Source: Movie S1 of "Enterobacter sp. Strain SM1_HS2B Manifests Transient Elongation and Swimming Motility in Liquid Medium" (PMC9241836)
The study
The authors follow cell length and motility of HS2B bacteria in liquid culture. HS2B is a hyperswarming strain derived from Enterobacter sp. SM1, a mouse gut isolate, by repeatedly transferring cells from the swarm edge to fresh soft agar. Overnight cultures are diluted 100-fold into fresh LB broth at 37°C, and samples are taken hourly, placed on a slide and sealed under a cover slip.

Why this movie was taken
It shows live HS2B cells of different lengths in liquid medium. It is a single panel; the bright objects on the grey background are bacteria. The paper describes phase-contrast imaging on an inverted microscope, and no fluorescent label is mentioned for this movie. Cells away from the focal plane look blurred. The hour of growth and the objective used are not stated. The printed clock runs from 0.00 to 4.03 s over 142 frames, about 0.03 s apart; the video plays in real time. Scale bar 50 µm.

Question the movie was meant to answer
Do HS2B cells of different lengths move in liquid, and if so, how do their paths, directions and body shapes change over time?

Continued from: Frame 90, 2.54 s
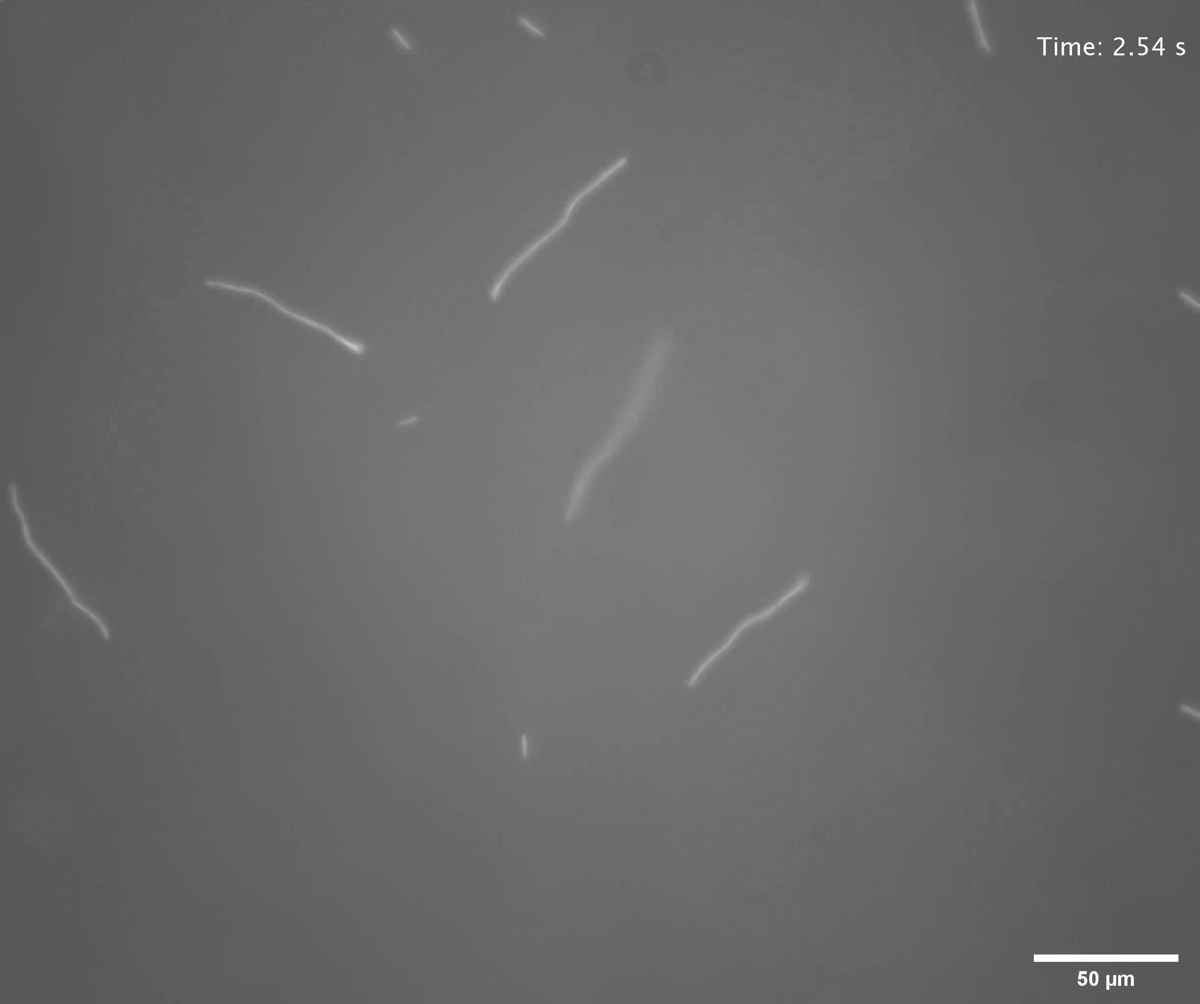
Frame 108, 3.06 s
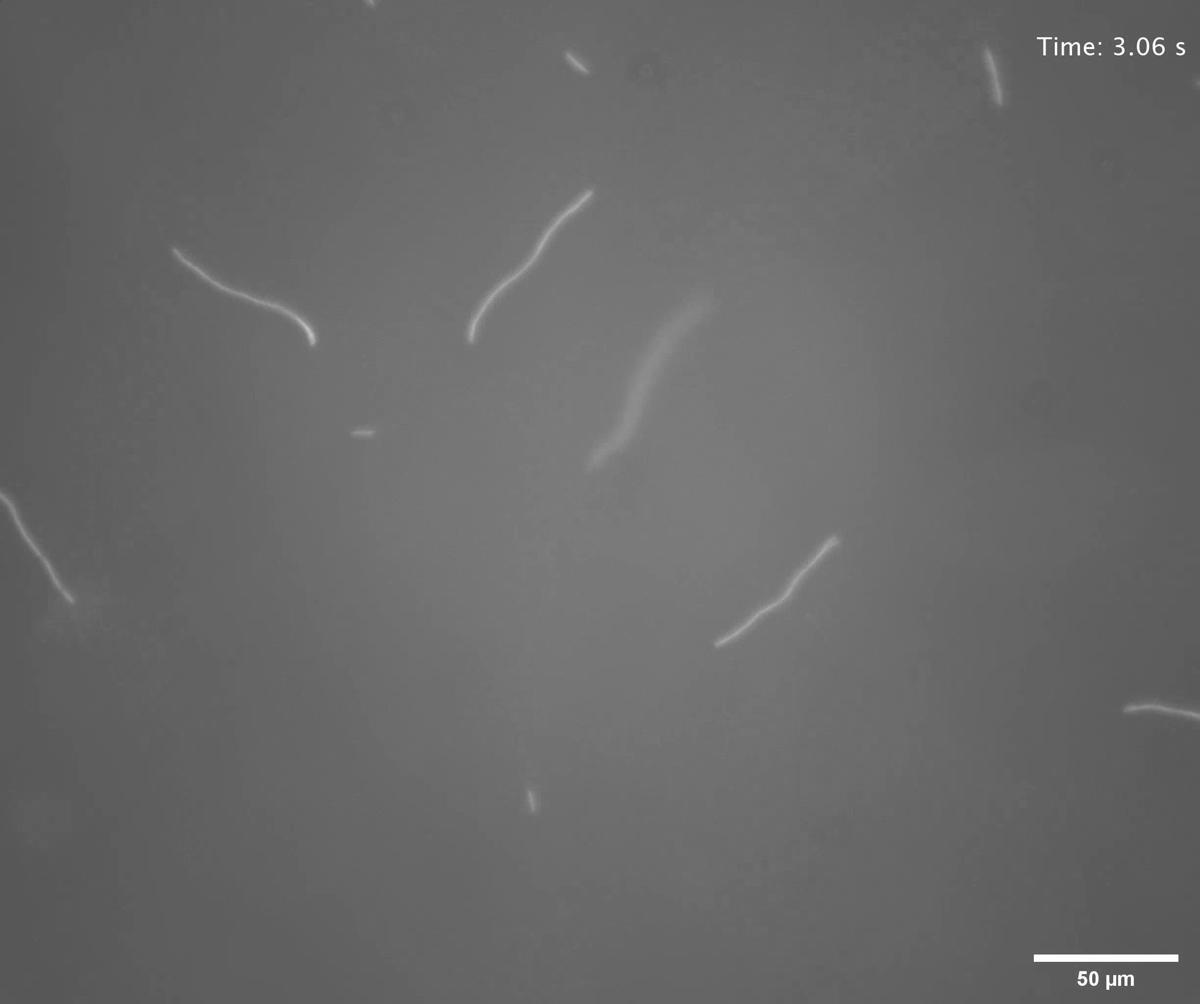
The HS2B cells keep making forward runs across the whole length range, and one newcomer now fills the gap between rods and filaments. The cell that entered at the top edge is fully in view at about 20 µm and swims at roughly 37 µm/s, like the longer and shorter cells. Speed varies little with length here, consistent with thrust and drag growing together.

The hooked cell repeats its hook-up outline in about 0.33 s, and its tip brightens again on the passage from hook-up to hook-down. It holds about 30 µm/s. The upper filament's leading end alternates about every 0.16 s at nearly the same speed as before.

The rod below the hooked cell does not run evenly: it slows from about 38 to 24 µm/s near 2.8 s, recovers, and reorients by about 10-15°. It never stops, so this could be a partial loss of bundling as one or a few motors switch, or simply uneven thrust. The uppermost of the original rods swims out of the field. The central filament blurs further but still makes about 36 µm/s. A long cell entering from the right swings its leading end, probably rolling too. No cell reverses.

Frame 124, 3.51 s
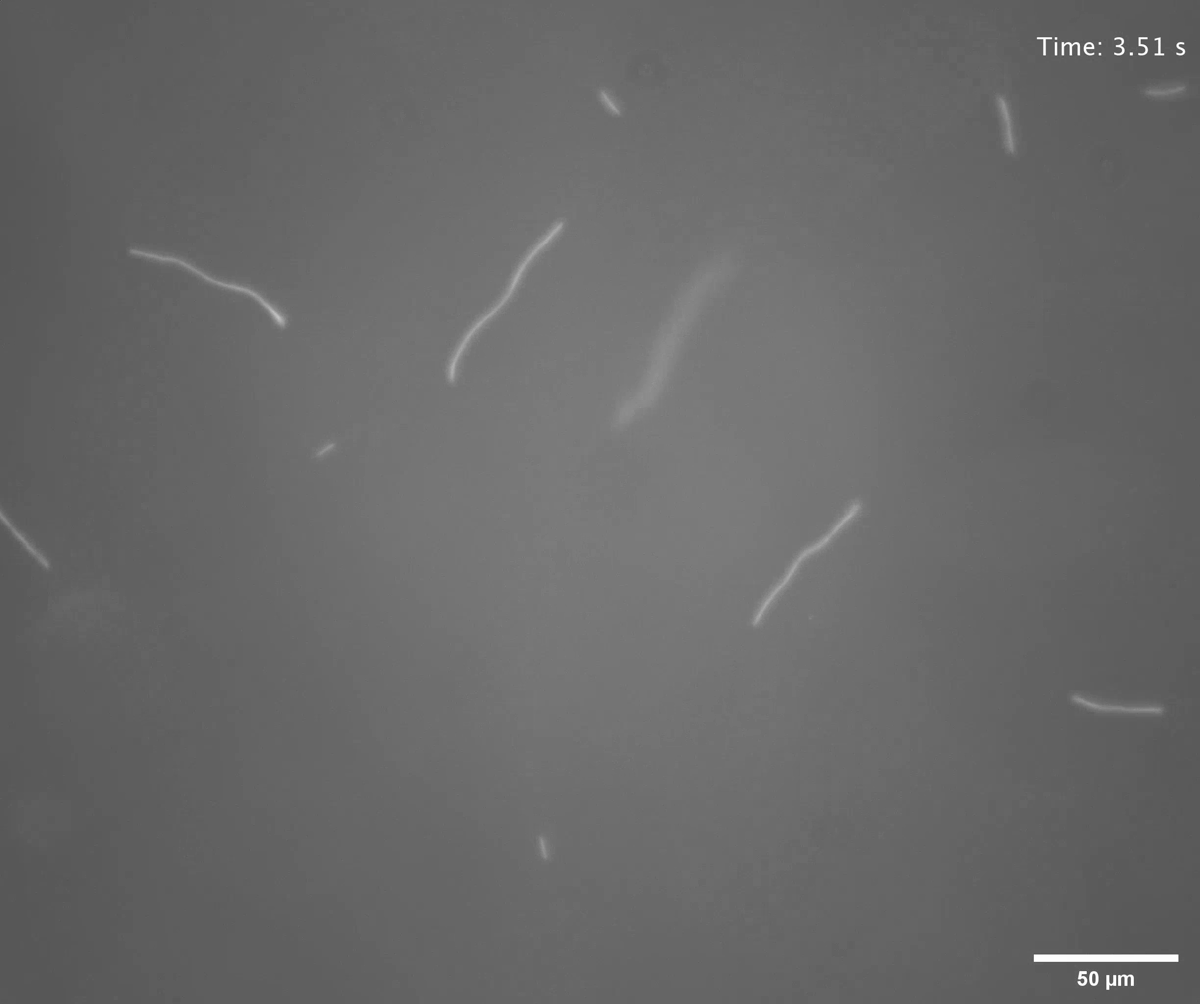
HS2B cells of every length class keep running forward, and the length range is now nearly continuous. A cell of about 14 µm and the long cell from the right, about 30 µm, are both fully in view and swim at roughly 38 µm/s, alongside rods and filaments at 29-39 µm/s. No cell reverses.

The rod below the hooked cell turns through about 25-30°, in the opposite sense to its previous turn. The turn is uneven: the cell slows from about 35 to 27 µm/s as it begins, then resumes about 38 µm/s on the new heading. A change of sense with a dip in speed argues against the constant curvature expected from swimming beside one glass surface. It could be a weak, partial tumble in which a few motors switch and the bundle loosens without coming apart, but the flagella are unseen.

The upper and central filaments each complete about three shape cycles, near 6.5 rolls per second. The hooked cell rolls about every 0.33 s, its tip flaring on one passage and brightening weakly on the return. This still fits a bend circling through depth.

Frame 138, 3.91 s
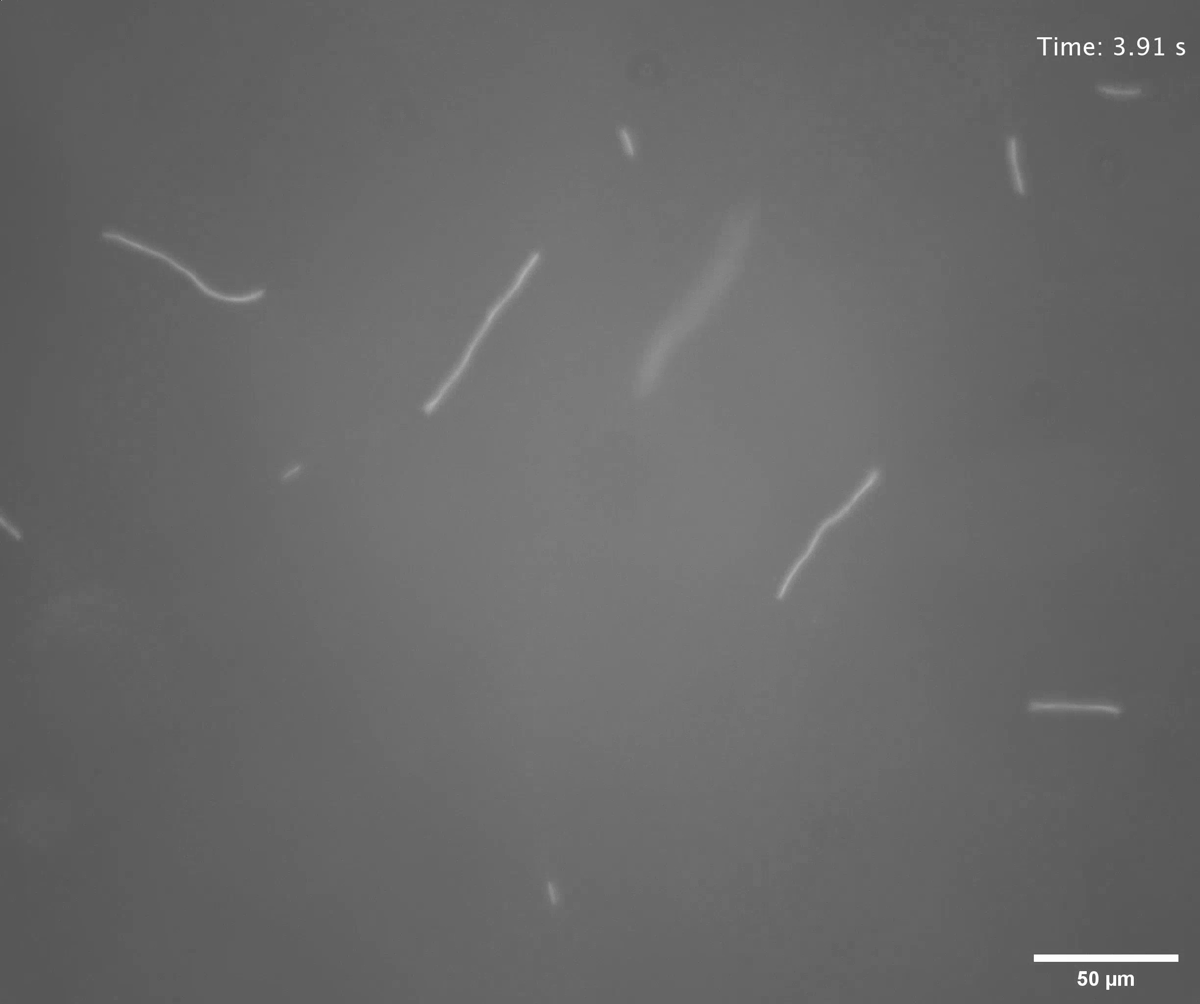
The HS2B cells keep running without a reversal, at about 29-40 µm/s from rods to filaments, and the upper filament keeps rolling as a body of constant shape. Its leading end curls to one side, passes through straight and curls to the other about 6.5 times a second, with the mid-body kink reversing in step and the swing undiminished to the end of the interval. Because it passes through straight twice per roll, single straight outlines do not mean that the cell has relaxed. Front and middle keeping one fixed relation is what a stiff, bent or helical wall would give; active or elastic bending is not needed here. It still makes about 34 µm/s.

The hooked cell keeps rolling about every 0.3 s, its tip flaring on one passage and brightening weakly on the other, and it advances at about 29 µm/s. The lower filament repeats in about 0.2 s.

The rod below the hooked cell now swims nearly straight at about 36 µm/s, so whatever turned it was brief. The roughly 11 µm rod that entered at the top edge turns by about 20° without slowing.

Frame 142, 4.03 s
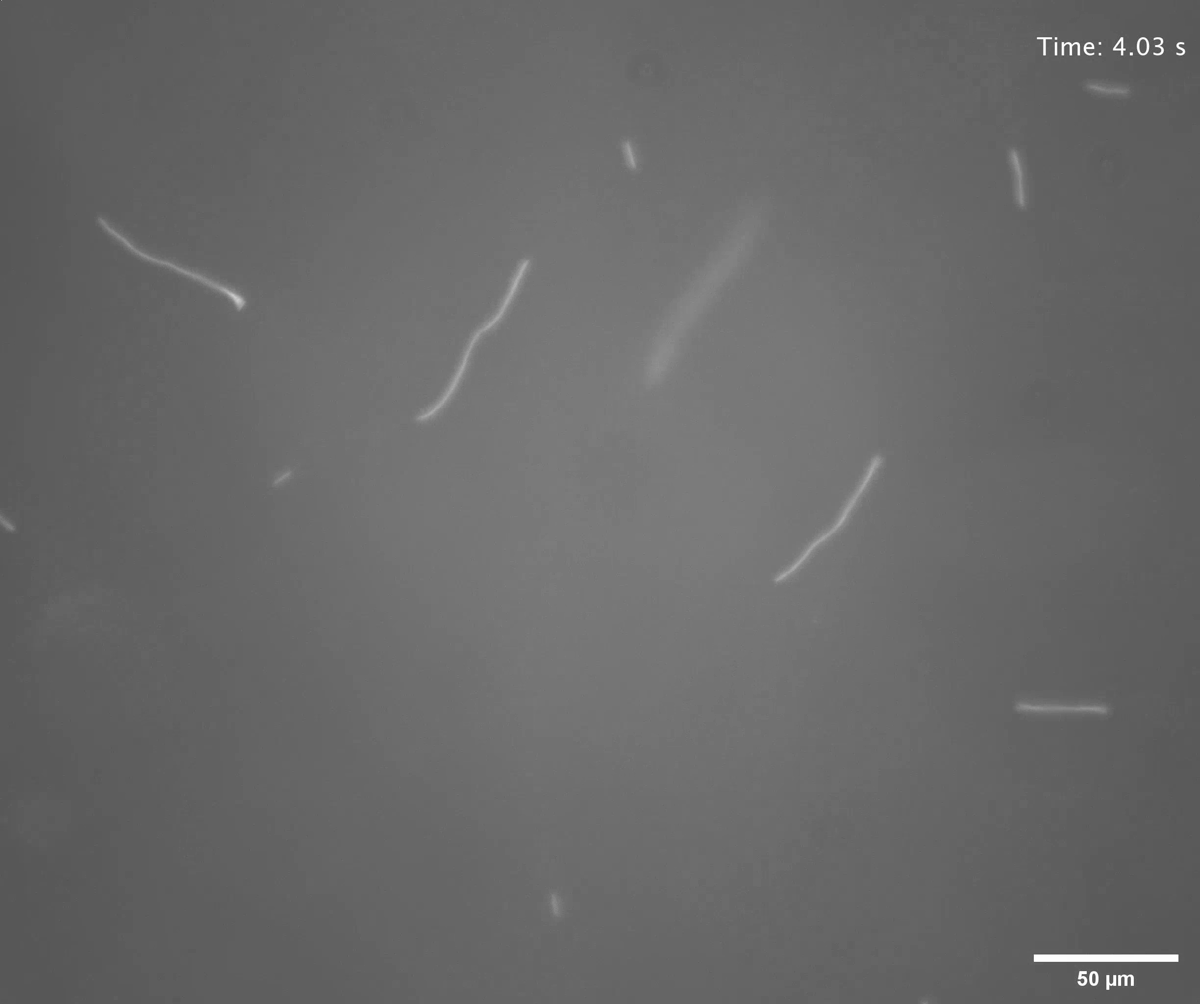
HS2B cells of every length end the movie still running forward. Those clear enough to track, from rods to the filaments of about 30 µm and longer, make roughly 30-42 µm/s, and none reverses.

Rolling now shows clearly in the roughly 30 µm cell: it appears straight, bows to one side, straightens, bows to the other side and straightens again in about 0.12 s, or some eight rolls per second if no cycles are missed. The upper filament's leading end swings from one side through straight to the other, continuing its regular roll. The hooked cell's tip brightens again as it leaves hook-up, and the blurred central filament still changes outline.

In *E. coli*, runs typically last about 1 s and tumbles about 0.1 s (PMC8291660). Four seconds without a stop or reversal in any tracked cell suggests forward-biased motors here. The sample is small, however, and a brief tumble need not show as a large turn: in *E. coli* elongated with cephalexin, reorientation angles become smaller as cells lengthen (PMC5435708).

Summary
These HS2B cells swim as flagellated bacteria whether short or greatly elongated. Rods of about 8-11 µm, intermediate cells of about 14-30 µm and filaments of about 50-70 µm all run forward throughout, in differing directions that bulk flow would not produce. Thrust probably grows with length as more motors are added, offsetting drag; flagella are not visible.

Filament outlines recur at about 2.5-8 cycles per second, best explained by stiff bent or helical bodies rolling against the flagellar bundles. The hooked cell cycles slowest: about three per second at first, about 2.5 near 1.2 s and about three again from 2.1 s. A rod and the central filament cross between 0.83 and 1.23 s without slowing, probably at different depths; the rod turns by about 25° around the crossing. The central filament blurs progressively while still swimming, so it probably leaves the focal plane. One rod slows to about 24-27 µm/s near 2.8 and 3.3 s and turns about 25-30° around the second dip, perhaps a partial tumble. No tracked cell stops or reverses.

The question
Yes for movement: all trackable cells swim, and length makes little difference to speed. Averaged over their tracks, the three original rods make about 34-39 µm/s, the upper, lower and left filaments about 32-33, the hooked cell about 29 and the central filament about 37.

Paths are smooth, gently curving runs without reversal. The upper, lower and left filaments each rotate their axes by about 25-30°, mostly at 7-9° per second; the hooked cell turns about 12°. Rods turn faster: one turns about 35° by 2 s and a newcomer nearly 40° by the end. Body outlines change cyclically. In the six sharpest filaments, one fixed shape turning about its axis accounts for about 99% of the outline change, so little flexing is needed. A travelling bend could look similar in projection, but the hooked cell's once-per-roll tip flare shows movement through depth, and the authors' Movie S4 caption reports rigid-body rotation, not lateral undulation.

The movie answers movement clearly, but direction and three-dimensional shape only partly: it is brief, two-dimensional and contains few cells.

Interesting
1. Speed barely depends on length, from rods to filaments. In *E. coli* lengthened with cephalexin, by contrast, typical run speed was about 16 µm/s in normal cells and 11 µm/s at 10 µm length (PMC5435708). HS2B filaments may keep adding working motors. The speeds are secure for these cells, the cause is not. Test by staining flagella and tracking many cells, including cephalexin-treated parental SM1.

2. Rolling rate differs more than speed: the upper filament advances about 5 µm per shape cycle, the hooked cell about 10 µm, and the hooked cell's roll rate changes by about a quarter with little change in speed. A wide hook may raise rotational drag more than forward drag. I am fairly sure of the rates, which are steady over many cycles, but frames 0.03 s apart could alias faster rolling. Test with high-speed three-dimensional imaging and fluid modelling of measured shapes.

3. Cells make seconds-long runs with gentle turning in either sense. The upper, lower and left filaments turn one way; the right filament, the hooked cell and two rods turn the other way; and the central one hardly turns. This could mean suppressed motor switching, as reported for *E. coli* taken from swarms (PMC6426603), plus surface- or shape-induced curvature. I am confident of the turns, unsure of causes. Test by longer tracking at known depths, tethered-motor assays, and comparison with parental SM1 and a *cheY* mutant.

